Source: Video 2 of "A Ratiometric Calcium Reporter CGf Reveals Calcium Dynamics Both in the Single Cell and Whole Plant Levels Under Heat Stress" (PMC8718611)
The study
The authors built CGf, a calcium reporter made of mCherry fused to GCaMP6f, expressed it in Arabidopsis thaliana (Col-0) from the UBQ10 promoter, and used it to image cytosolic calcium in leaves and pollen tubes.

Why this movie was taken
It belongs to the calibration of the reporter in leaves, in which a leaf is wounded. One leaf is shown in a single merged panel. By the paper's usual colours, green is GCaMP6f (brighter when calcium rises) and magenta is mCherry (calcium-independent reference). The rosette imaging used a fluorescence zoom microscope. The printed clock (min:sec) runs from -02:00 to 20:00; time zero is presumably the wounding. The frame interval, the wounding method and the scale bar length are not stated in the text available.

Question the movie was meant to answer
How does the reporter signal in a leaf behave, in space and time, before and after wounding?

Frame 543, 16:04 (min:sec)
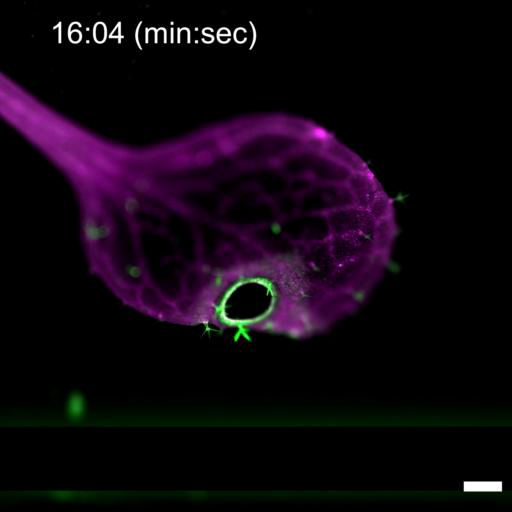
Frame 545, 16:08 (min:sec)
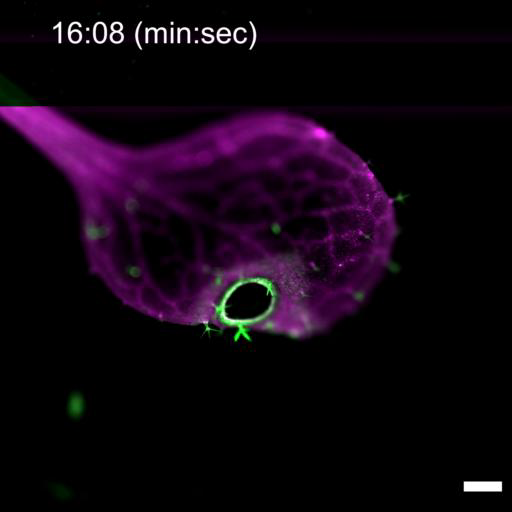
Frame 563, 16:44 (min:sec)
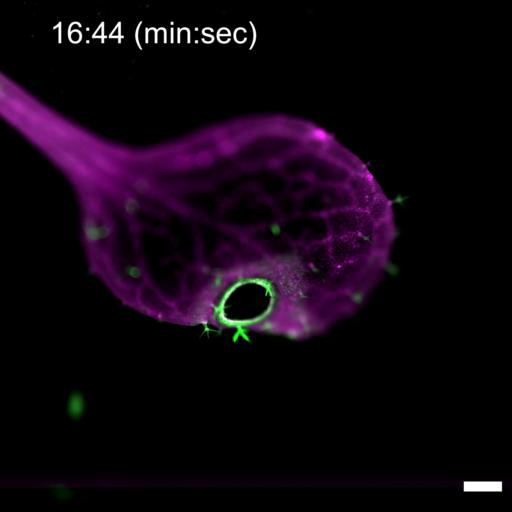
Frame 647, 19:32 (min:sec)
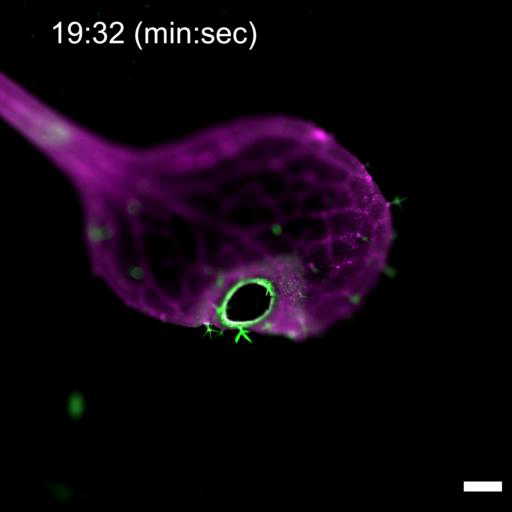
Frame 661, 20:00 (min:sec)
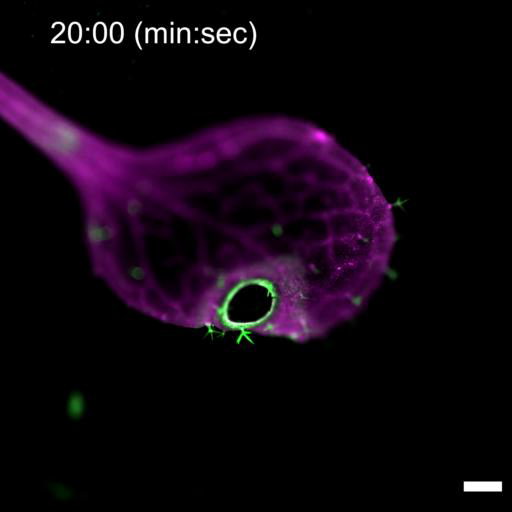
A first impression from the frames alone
A second, slow GCaMP6f front runs up the petiole toward the wounded blade. Seen: from about 16:40 a compact GCaMP6f rise appears at the rosette end of the petiole and moves toward the blade at roughly constant pace to 20:00 (compare 17:28, 18:08, 18:44, 19:20, 20:00). It has a sharp leading side and a fading wake, and mCherry does not rise with it. The earlier notes put it some fifteen to twenty times slower than the first wave and opposite in direction. Inference: near-constant pace over more than three minutes fits a regenerative cell-to-cell relay or a carried stimulus better than free diffusion from one source, which should slow down. It may be a return signal from the rosette, a delayed systemic wound response, or spontaneous activity. The background does not mention a delayed inbound wave.

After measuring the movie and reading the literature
Slow calcium pulse climbs petiole after leaf burn
In the one burned leaf shown, a compact calcium pulse entered the leaf stalk from the rosette side about 17 minutes after the burn and crept toward the blade at about 6.5 micrometres per second; whether the burn caused it is untested.

What is missing comes first: one burned leaf is shown, the source of the pulse is off frame, and there is no unburned petiole at the same zoom. Cause and mechanism are untested.

The leaf was burned for 2 s with a red laser to find the reporter's maximum ratio (Suppl. Fig. S3). The expected event follows: GCaMP brightens along the midvein and reaches the frame edge through the petiole within about 8 s, at several hundred um/s, like published vascular waves of 100-500 um/s.

The finding is a second event, in 1 of 1 burned leaves. Near 16:50 a compact green patch enters from the rosette side and creeps toward the blade until the movie ends. A kymograph shows one clean diagonal. The front moves at 6.5-6.8 um/s for about 1.1 mm (R2 0.998), with window speeds of 6.3, 7.1 and 5.4 um/s. GCaMP roughly triples; mCherry stays within about 4%; the petiole is still to about 0.15 pixel. No comparable compact pulse was found before the burn or at 5-16 min. I regard it as a real calcium signal.

How it spreads is inference. Local wound and touch waves start at 7.5-11.8 um/s but slow, as diffusion predicts. Diffusion from the frame edge fits poorly here. Against my reading, a square-root law from a distant, free origin fits the front slightly better than a line (rms 13.9 versus 17.6 um), though it needs a coefficient over 100 times glutamate's. A relay or carried stimulus is favoured, not proven.

What caused it is open. The burn may have provoked a delayed return. The imaging light is as likely: in the unwounded rosette of Movie 1, late rises begin near the centre 20-25 min after blue light and spread outward through both youngest leaves at about 9 um/s, and the main pulse appears about 19 min into recording. Yet those rises last about 12 min at a point rather than one, and the clearest petiole case ran the other way at about 3 um/s. The compact pulse itself was absent there (0 of 1). Touch off frame is also possible.

The authors do not describe it in the passages read; their 20:00 thumbnail shows an unmarked pale petiole patch, while the plot follows only the wound rim. The nearest opened paper is PMC9586480; the delay, inbound direction and long travel are what remains new. Decisive next: the other six burned plants, an unburned leaf under the same light, and a red calcium reporter imaged without blue light.

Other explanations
1. Delayed systemic return provoked by the burn (0.3). For: a strong vascular wave left through this petiole. Against: one leaf, 16 min gap, no control.
2. Late blue-light response of the rosette (0.35). For: GCaMP excitation itself triggers Ca2+ signals and newer leaves (5-8) show an extra late peak. In Movie 1 (unwounded) late rises start near the centre about 20-25 min after blue onset and spread base-to-tip in both youngest leaves at about 9 um/s (r about 0.8); the main pulse enters about 19 min after recording starts. Against: those rises last 700-805 s at a point versus 48-60 s here; the clearest Movie 1 petiole case ran toward the centre at about 3 um/s (r -0.70); leaves 3-4 carry no extra peak in Fig. 4C. The age of the burned leaf and its blue-light history are not stated.
3. Local wave from unseen touch, insect or damage off frame (0.2). For: such waves start at 7.5-11.8 um/s. Against: they slow; slowing here is at most mild over 1.1 mm.
4. Spontaneous activity (0.1). No other compact pulse in the windows tested, but one 22 min record cannot give a rate.
5. Artefact: drift, focus, splice, droplet, debris (0.05). Against: flat mCherry, still petiole, smooth clean-frame front; no calcium-insensitive line to close it.

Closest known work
Nearest: PMC9586480 (opened, passages read): local wound/touch waves start at 7.5/11.8 um/s and slow; vascular waves 100-500 um/s; glutamate front r~t^0.494, D=116 um2/s. Same: speed class of the late pulse, and the fast first wave. What is left as new: delay of about 17 min, inbound direction in the burned leaf's own petiole, and about 1.1 mm of travel with at most mild slowing, in one leaf.
PMC3927637 (opened, passages read): root salt gives mature leaves a fast peak then a very slow wave-like rise from 6 to 60 min. Same: fast then slow phases. Differs: stimulus, broad rise, velocities 0.03-0.52 mm/s.
PMC12411437 (opened, passages read): leaf-to-leaf wound waves and spread from veins; no late inbound pulse in those passages.
PMC10511701 (opened, passages read): touch Ca2+ spreads from leaf tip toward petiole, the opposite direction.
PMC8904797, PMC10582025, PMC8700420: search entries only.

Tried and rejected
Splice or dropped-channel artefact: rejected. Drift, focus or moving object: rejected. Diffusion from the frame edge: rejected by fit; from a distant origin: not rejected by fit. First reader's 15-20x ratio: rejected. "Constant pace": weakened to "no more than mild slowing". Tissue layer: unresolved; patch near-central, later about 0.1 mm to one side. Movie 1 speeds are rough: 35 s sampling, moving leaves, noisy onset maps, blade-base fit r only 0.49.

